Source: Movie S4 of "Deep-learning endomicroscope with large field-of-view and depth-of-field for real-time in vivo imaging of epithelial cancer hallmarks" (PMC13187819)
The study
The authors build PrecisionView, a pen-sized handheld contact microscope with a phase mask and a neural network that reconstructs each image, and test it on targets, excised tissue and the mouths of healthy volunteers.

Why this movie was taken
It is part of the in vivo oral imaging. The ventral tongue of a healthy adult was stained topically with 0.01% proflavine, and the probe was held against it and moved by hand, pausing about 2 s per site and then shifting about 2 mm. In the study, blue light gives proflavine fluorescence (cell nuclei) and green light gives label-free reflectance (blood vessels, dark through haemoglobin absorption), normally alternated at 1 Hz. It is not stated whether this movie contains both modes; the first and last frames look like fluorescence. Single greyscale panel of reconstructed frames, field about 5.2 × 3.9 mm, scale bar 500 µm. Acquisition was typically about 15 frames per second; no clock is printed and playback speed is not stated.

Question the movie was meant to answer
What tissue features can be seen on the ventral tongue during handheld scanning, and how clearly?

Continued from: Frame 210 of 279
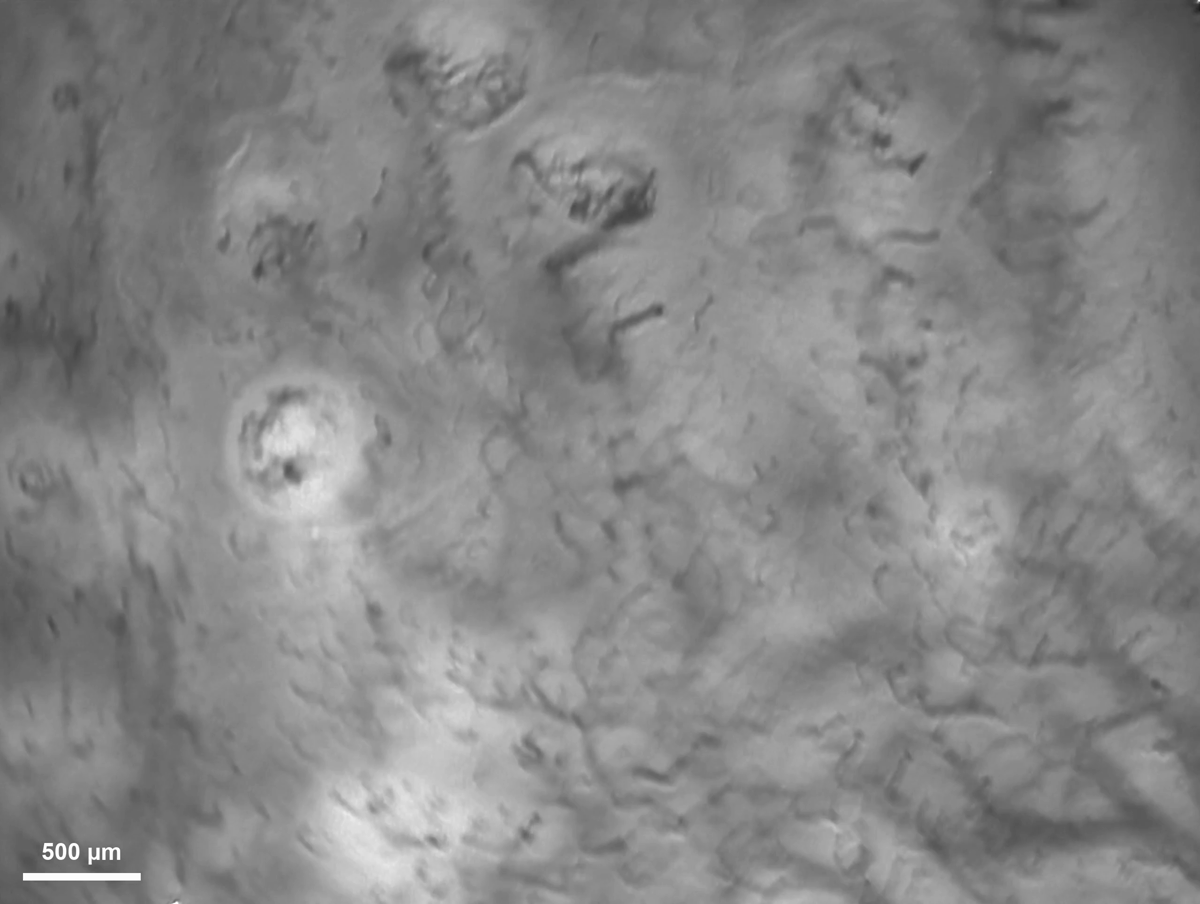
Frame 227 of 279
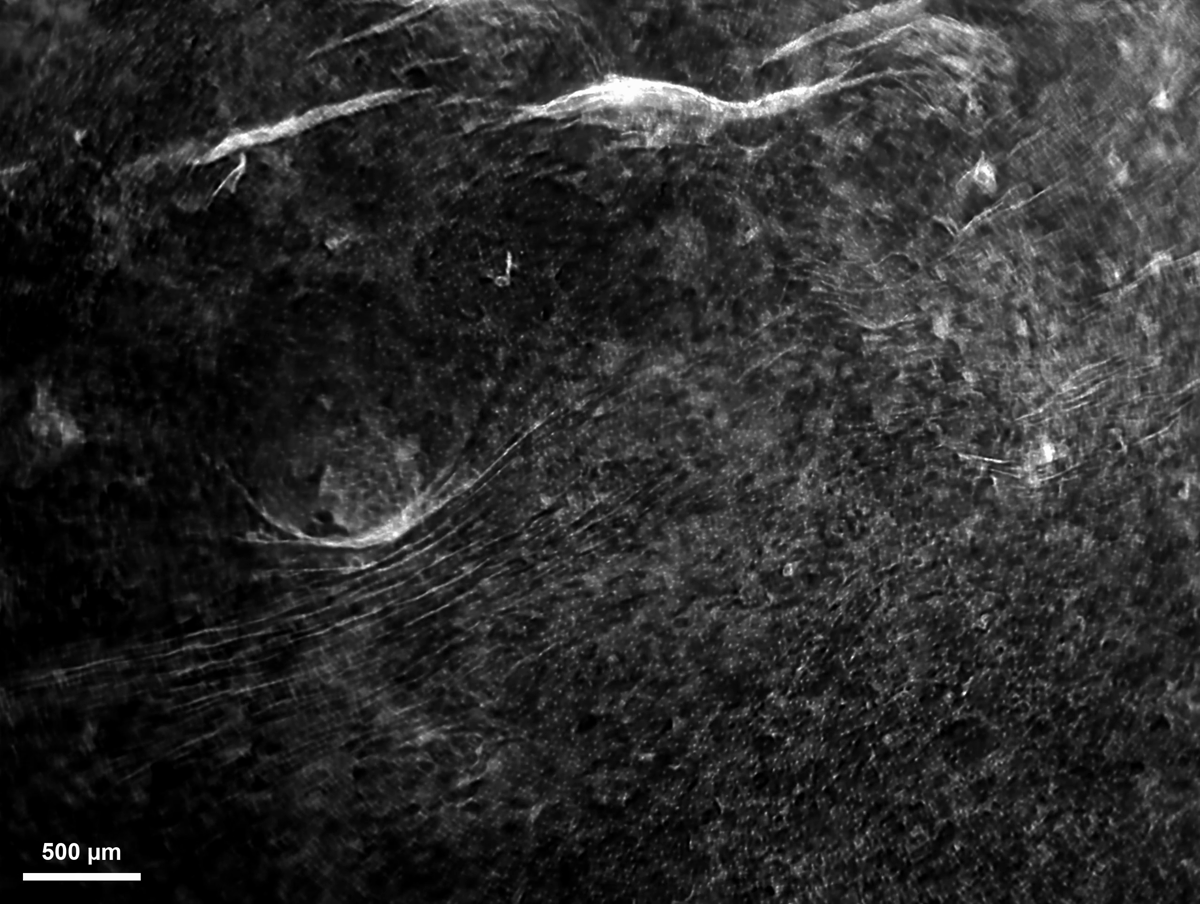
The mucosa comes to rest, and its surface folds prove to have survived the drag. In reflectance, loops, deeper mesh and vascular tufts move together by only about 0.1 mm and stay filled. Once proflavine marks the surface, creases up to about 2 mm long curve sharply beneath the rounded structure.

At the mode switch, the vascular tuft briefly appears with the dyed rim beneath it. Soft epithelium is therefore probably gathering around the base of a raised papilla or fold. Brighter bands run beside two of the upper elevations, which fits dye or mucus held in grooves between them. The angular, mesh-textured patch over the lower part of the structure may be a flap of loosened squamous cells.

Small, separate nuclei dot the central and right mucosa without visible crowding; those on the left remain faint.

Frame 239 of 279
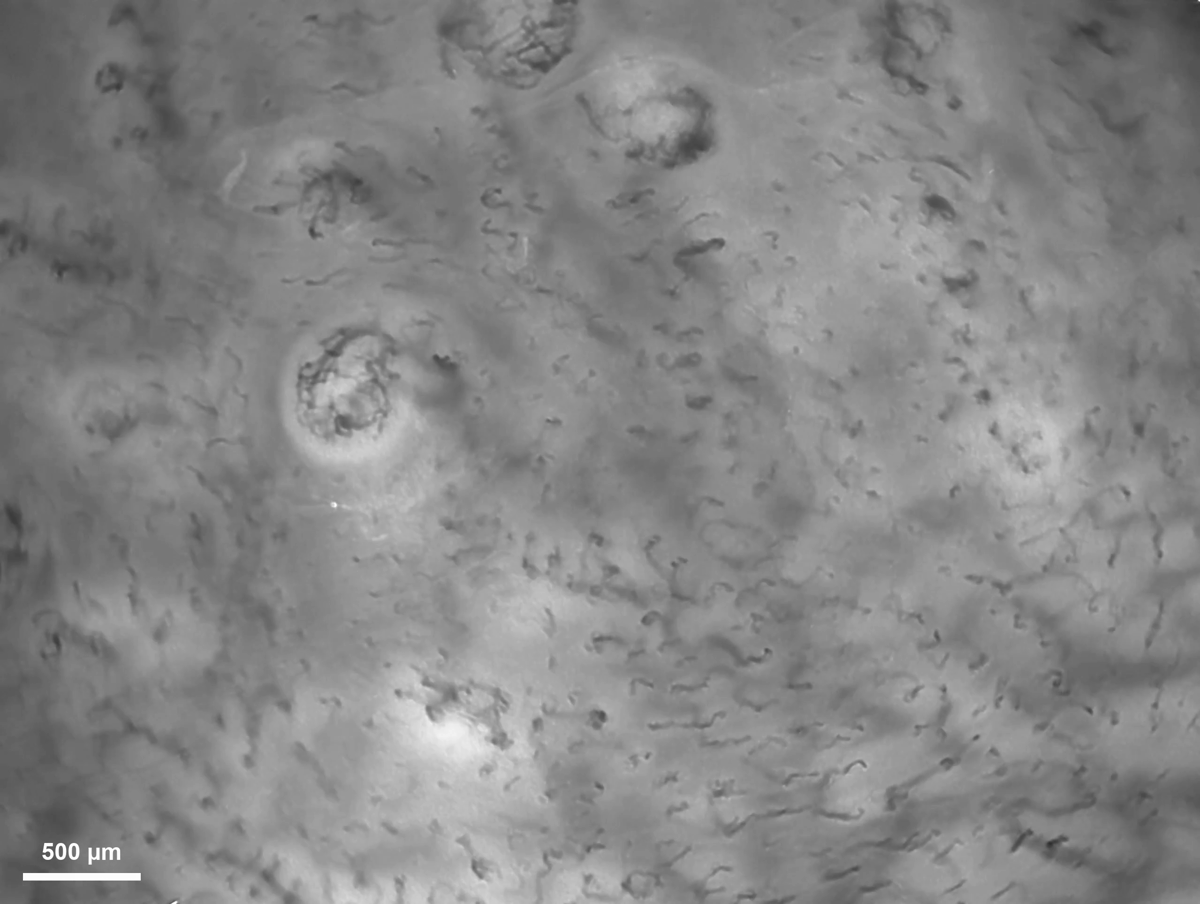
The stained surface rests while the vascular bed shifts beneath it. Proflavine-marked nuclei on the right and centre hold exactly still until the switch, and the rounded structure's rim moves by well under 0.1 mm. Yet the tufts and loops reappear about 0.2 mm or more from where they were last seen. The outer cells are therefore probably gripped by the probe again while the tongue moves under them. In reflectance, loops and tufts on both sides then drift together by about 0.1 mm, and they blur and recover without a clear change in calibre, so perfusion looks unchanged.

The switch sharpens the anatomy of the elevations. The rounded structure's coiled tuft sits inside a pale collar, whereas the dyed rim and creases lie roughly half a millimetre from the tuft's centre, beyond that collar. The superficial epithelium is therefore probably buckling to one side of the raised core, not over it, although that offset changes as the layers slide. One bright dyed band lay between two upper elevations, which may mean pooling in a groove.

Fainter tufts also appear in pale patches at far left, right and lower centre. The right-hand one lies close to a dyed cluster with short creases, so it may be a lower papilla wrinkling its own surroundings, although defocus could mute its outline. All tufts remain discrete among ordinary loops, consistent with normal papillae or fold tips.

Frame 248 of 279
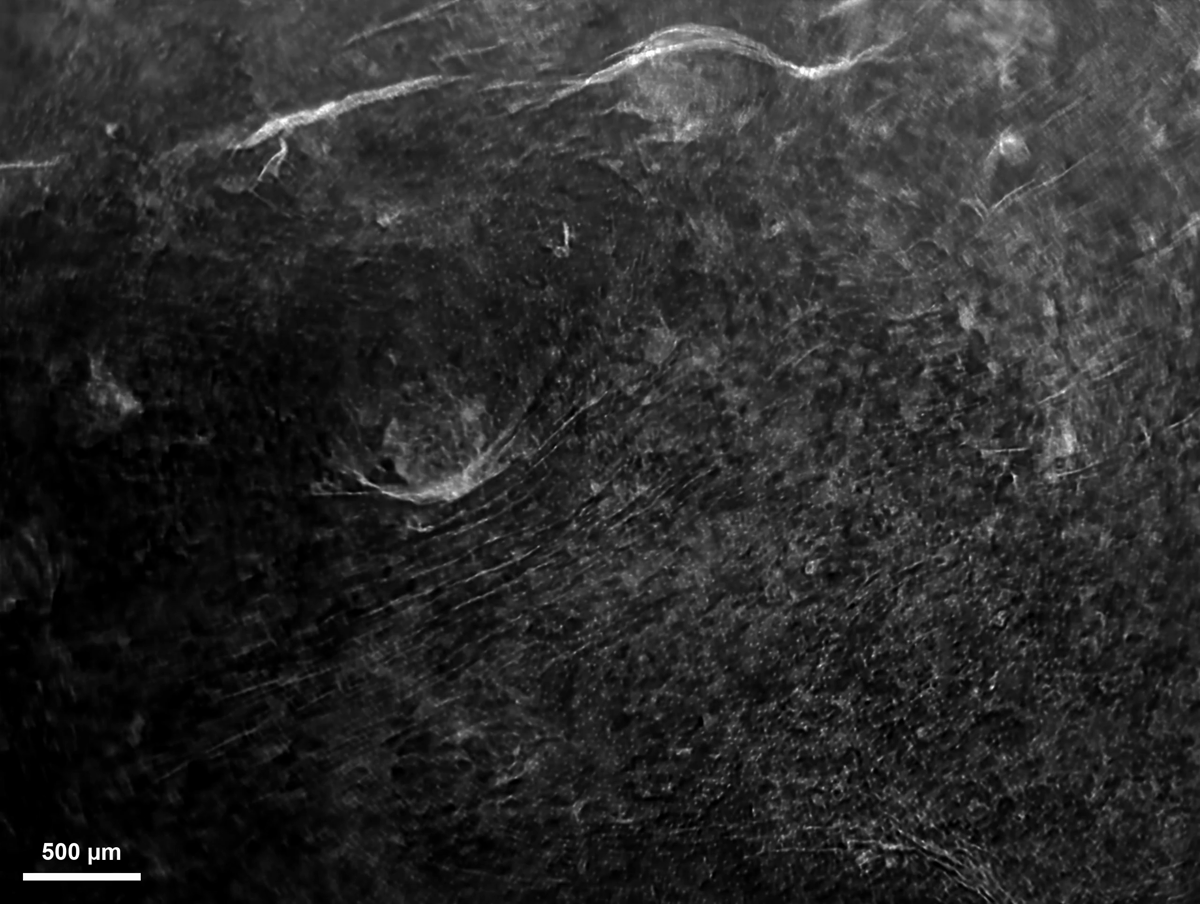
The mucosa rests briefly, then the probe drags it about 0.3 mm. Loops and tufts hold position before smearing along the travel direction, with longer streaks in the lower mucosa. The tufts on left and right travel by much the same amount, so the vascular bed moves nearly as one piece. Tufts reappear as motion slows, with no sign that their vessels emptied.

Proflavine then marks separate, point-like nuclei across the centre and lower right and between creases below the rounded structure, still without crowding. The surface has not kept up everywhere. Since the last proflavine view, the rounded structure's rim has advanced about 0.3 mm, close to the vessels, but nuclei and the dyed cluster on the right have advanced only about 0.1 mm. The raised structure therefore probably carries its own surface along, while the outer cells on the right cling to the probe and lag behind their capillaries. The far lower left remains unresolved.

Creases up to about 2 mm long survive this drag too, though fainter, again curving beneath the structure where the moving and the lagging surface meet. Above, a bright dyed band arches along the margin of an upper elevation, possibly dye pooled in a groove. The right-hand dyed cluster now nearly overlies the pale patch and its tuft, but because the two layers slide past each other, this overlap is weak evidence for a papilla there.

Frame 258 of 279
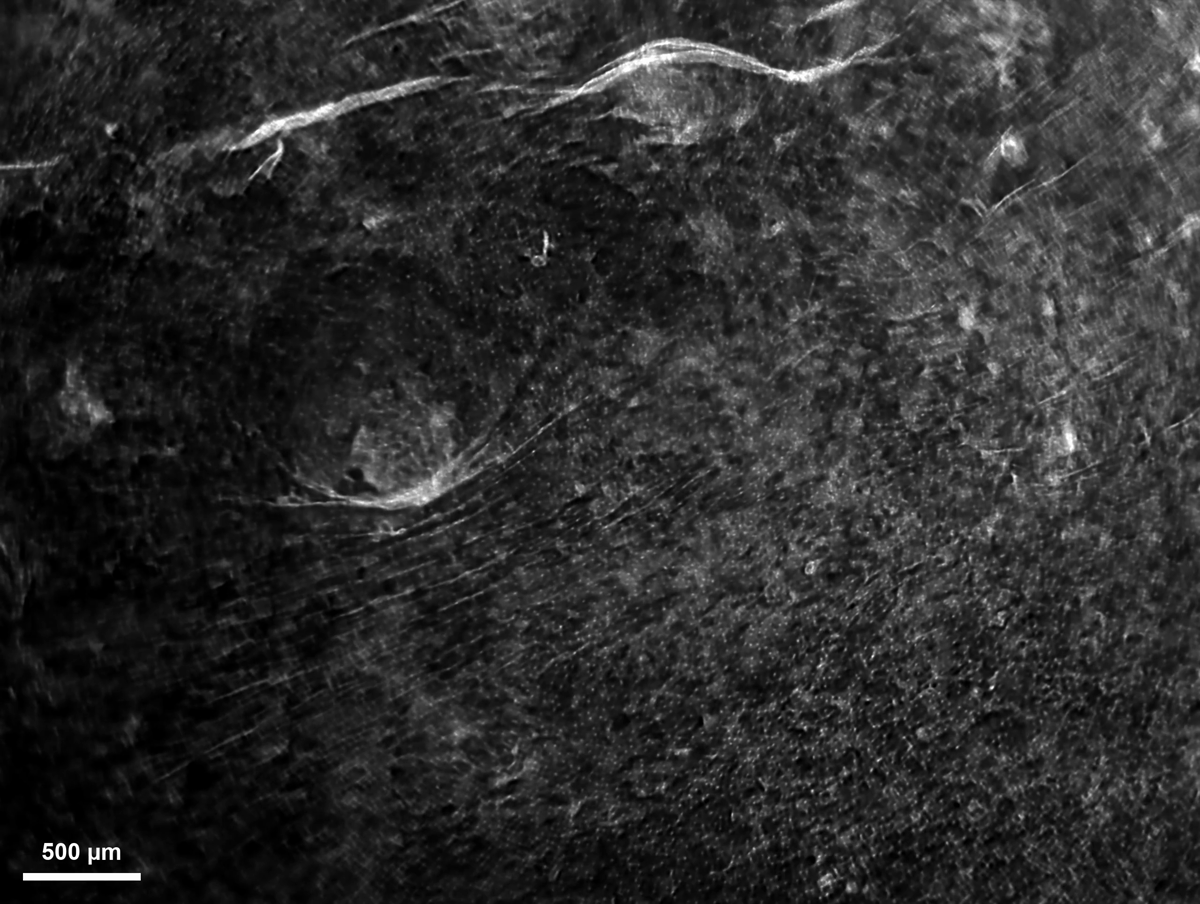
The probe now shears the mucosa within its own surface: one patch slips while the neighbouring epithelium stays held. The sheet is still at first. Then the rounded structure's rim, the pale patch to its left and the central bright cluster jump about 0.1 mm in one direction and stop, with nuclei smearing only there. Nuclei on the right, the right-hand dyed cluster and the outer ends of the lower creases hardly move, so these areas probably stay gripped by the probe. The lower dyed cluster with its creases slips farther and mostly leaves the field, so its motion is separate from that of the gripped tissue.

As the patch settles, point-like, widely spaced nuclei emerge across the dark rounded area above the rim, where they had been hazy. Squamous epithelium therefore probably covers this elevation, further weakening the bubble reading. Creases persist beneath the rim at altered angles, as expected when soft epithelium accommodates strain between slipping and held tissue.

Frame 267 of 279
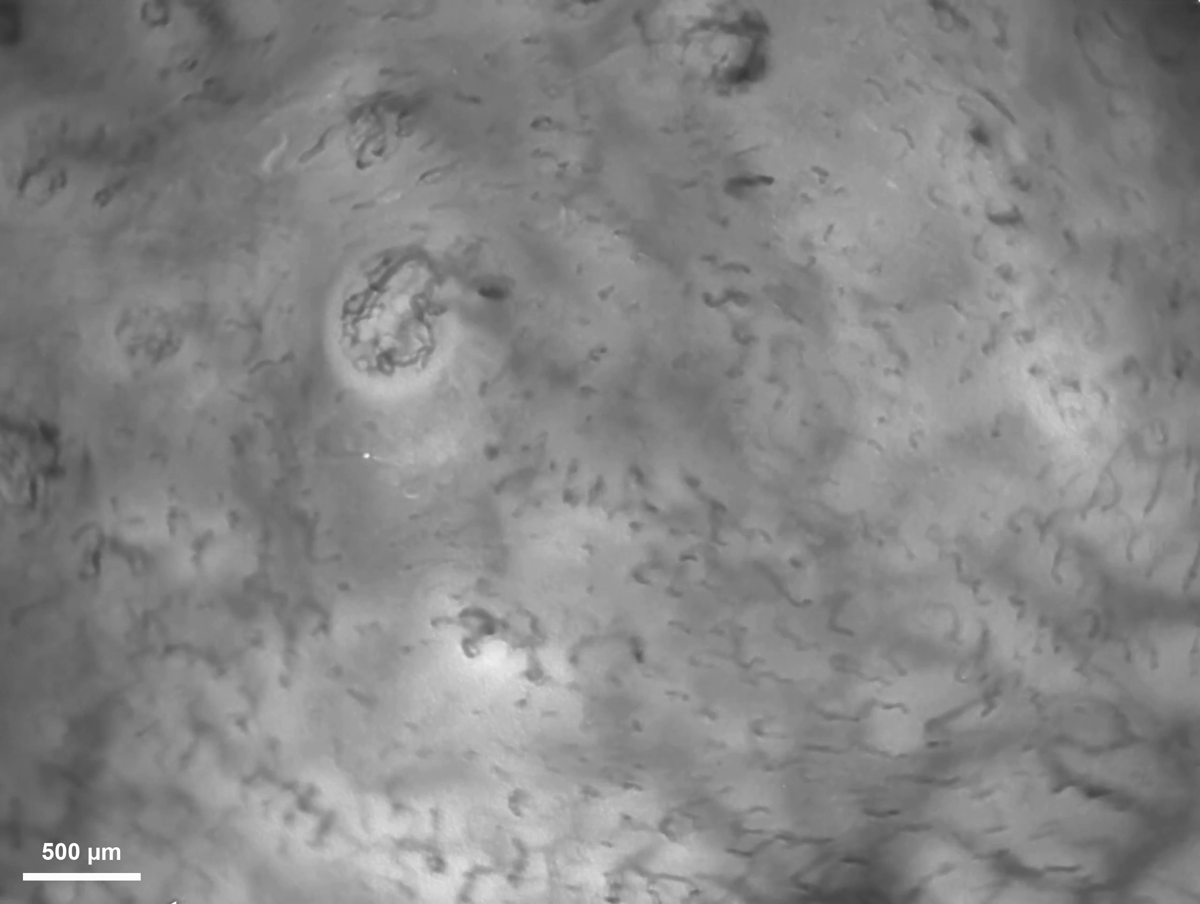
The mucosa pauses, then slides about 0.25 mm with its capillary bed still filled. While proflavine marks the surface, nuclei, creases and dyed rims all hold still, so the earlier slip has stopped and the surface keeps its folds. The vessels, however, reappear about 0.2–0.25 mm back from where they were last seen before the proflavine view. The deeper tissue has probably recoiled from the previous drag, even under right-hand surface cells that never moved.

In reflectance, the rounded structure's tuft, the right-hand pale patch, the low central tuft and the deeper mesh travel by similar amounts in the same direction, so the vascular bed moves as one. Any remaining shear must lie above it. Loops are briefly drawn out, then sharpen into hooks and coils as motion slows.

At the switch, the coiled tuft lies beneath the dark rounded area where separate nuclei had just been seen, with the dyed rim about half a millimetre away. This modestly supports a papilla or fold tip, squamous epithelium over a vascular core, with the caution that surface cells and core are not fixed in register. At the upper elevation, the bright dyed band again borders its tuft.

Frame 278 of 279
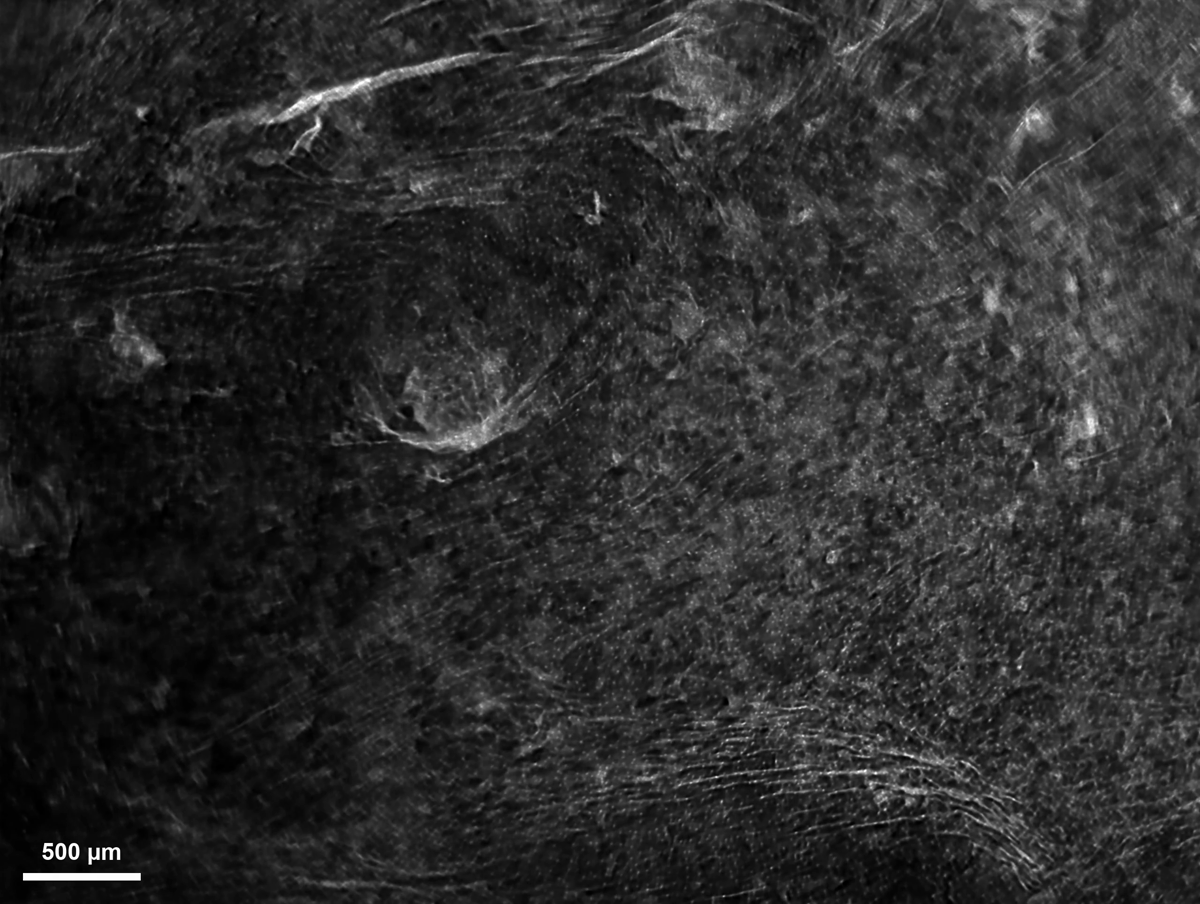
The mucosa glides about 0.2 mm farther, slows and comes to rest with its blood supply still filled. The loops, the low central tuft and the rounded structure's tuft travel together, then hold position in reflectance without a visible change in calibre, so the vascular bed moves largely as one piece.

The surface again lags. Since the previous proflavine view the rounded structure's rim has moved about 0.3 mm, but nuclei on the right only about 0.1 mm, against more than 0.4 mm for the vessels below. Proflavine marks separate, widely spaced nuclei through the centre and right, some of them lined up between creases. They also extend over the low central tuft, which has no obvious dyed rim or tight creases. That tuft therefore probably sits in a lower, flatter papilla that strains the surface less than the rounded structure does.

The creases beneath the rounded structure have become faint, so those folds have largely relaxed. A bundle about 2 mm long now arches across the lower mucosa, above the deep venous trunks. It probably marks soft epithelium buckling where held and dragged surface meet, or over a bend or elevation near the edge of the field; the cause is not visible.

The scan thus ends with uncrowded superficial nuclei above discrete loops and tufts, consistent with healthy mucosa. The far lower left remains unjudged, and basal cells were not distinguished.

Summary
The ventral tongue's surface squamous cells are nourished by diffusion from capillaries in the connective-tissue papillae below. The views alternate every 14 frames or so, about 1 s if playback matches the typical acquisition rate. Proflavine marks separate superficial nuclei, mostly 35–45 µm from their nearest neighbour and roughly 350 per mm² where sharpest. In reflectance (about frames 5–19, 34–47, then on to 262–275), haemoglobin shows papillary loops above a blurred, probably venous, mesh.

The probe alternately held and dragged the mucosa. Drags (about 34, 139, 158, 210) moved it by 0.2 to about 0.9 mm, sometimes with local slip (82, 258). Early on, epithelium and vessels travelled together. From about frame 150 they were partly decoupled: nuclei stayed exactly in place (163–191, 220–232, and on the right 249–261) while the vessels beneath shifted by 0.1–0.3 mm. Loops stayed visibly filled with no clear calibre change, though flow was not measured.

A rounded elevation entered from about frame 61, and by 210 several carried coiled tufts. Creases gathered beside the first (139, 191, 227), weakened by 248, and were much reduced by 278 while another bundle arched elsewhere.

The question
The movie partly answers it. Handheld scanning shows widely spaced superficial nuclei (frames 1, 139, 227), individual capillary loops and the deeper mesh (44, 68), and larger surface relief with creases and vascular tufts (139, 210–278). Nuclei and loops are clearest during pauses; motion smears them (34, 82, 210), and the far lower left rarely resolves nuclei. Deep trunks stay blurred, as expected from scattering.

No crowded nuclei or abnormal-looking vessel cluster is obvious, consistent with the healthy donor. The movie does not show basal cells, cell borders or blood flow. Each image is scaled to the same brightness, so dye uptake or blanching cannot be judged from it. Without measured nuclear size or a lesion for comparison, it cannot show how well dysplasia would be detected. Because the two modes are taken in turn and the layers shift, nuclei and vessels should be overlaid only where a mode-switch frame shows both.

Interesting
1. Discrete elevations carry coiled vascular tufts (frames 210–278). Another tongue recording from the same study shows many tufted papillae with dyed margins, and its bubbles look different, with sharp, thick outlines. The 0.4–0.6 mm size fits fungiform papillae, which average 0.56 mm [PMC6611804], but fimbriated fold tips remain possible. I am fairly confident they are vascularised tissue, less so which kind. Mapping the probe position, imaging taste pores or using optical coherence tomography would help distinguish them.

2. The stained surface and the capillary bed slide past each other. Between frames 161 and 191 the vessels moved 0.2 mm one way and 0.13 mm back under motionless nuclei, which looks elastic and is comparable to epithelial thickness (about 0.12–0.24 mm by optical coherence tomography [PMC7602587, PMC6787684]). By 278 the right-hand surface lagged the vessels by more than half a millimetre, too much for simple shear, so outer cells have probably slipped or been held by the probe. Creases form and fade near where held and dragged surface meet. I am confident of the relative motion, moderately of the cause. Depth-resolved imaging with force recording would test it.

3. Papillary loops differ regionally in orientation: largely parallel on the left and more varied over the venous mesh on the right (68). The left-hand loops keep their shape and direction through repeated drags (6–127), which modestly favours native papillary architecture over tilting by the probe. Imaging the same site at several pressures and drag directions, or without contact, would separate the two.

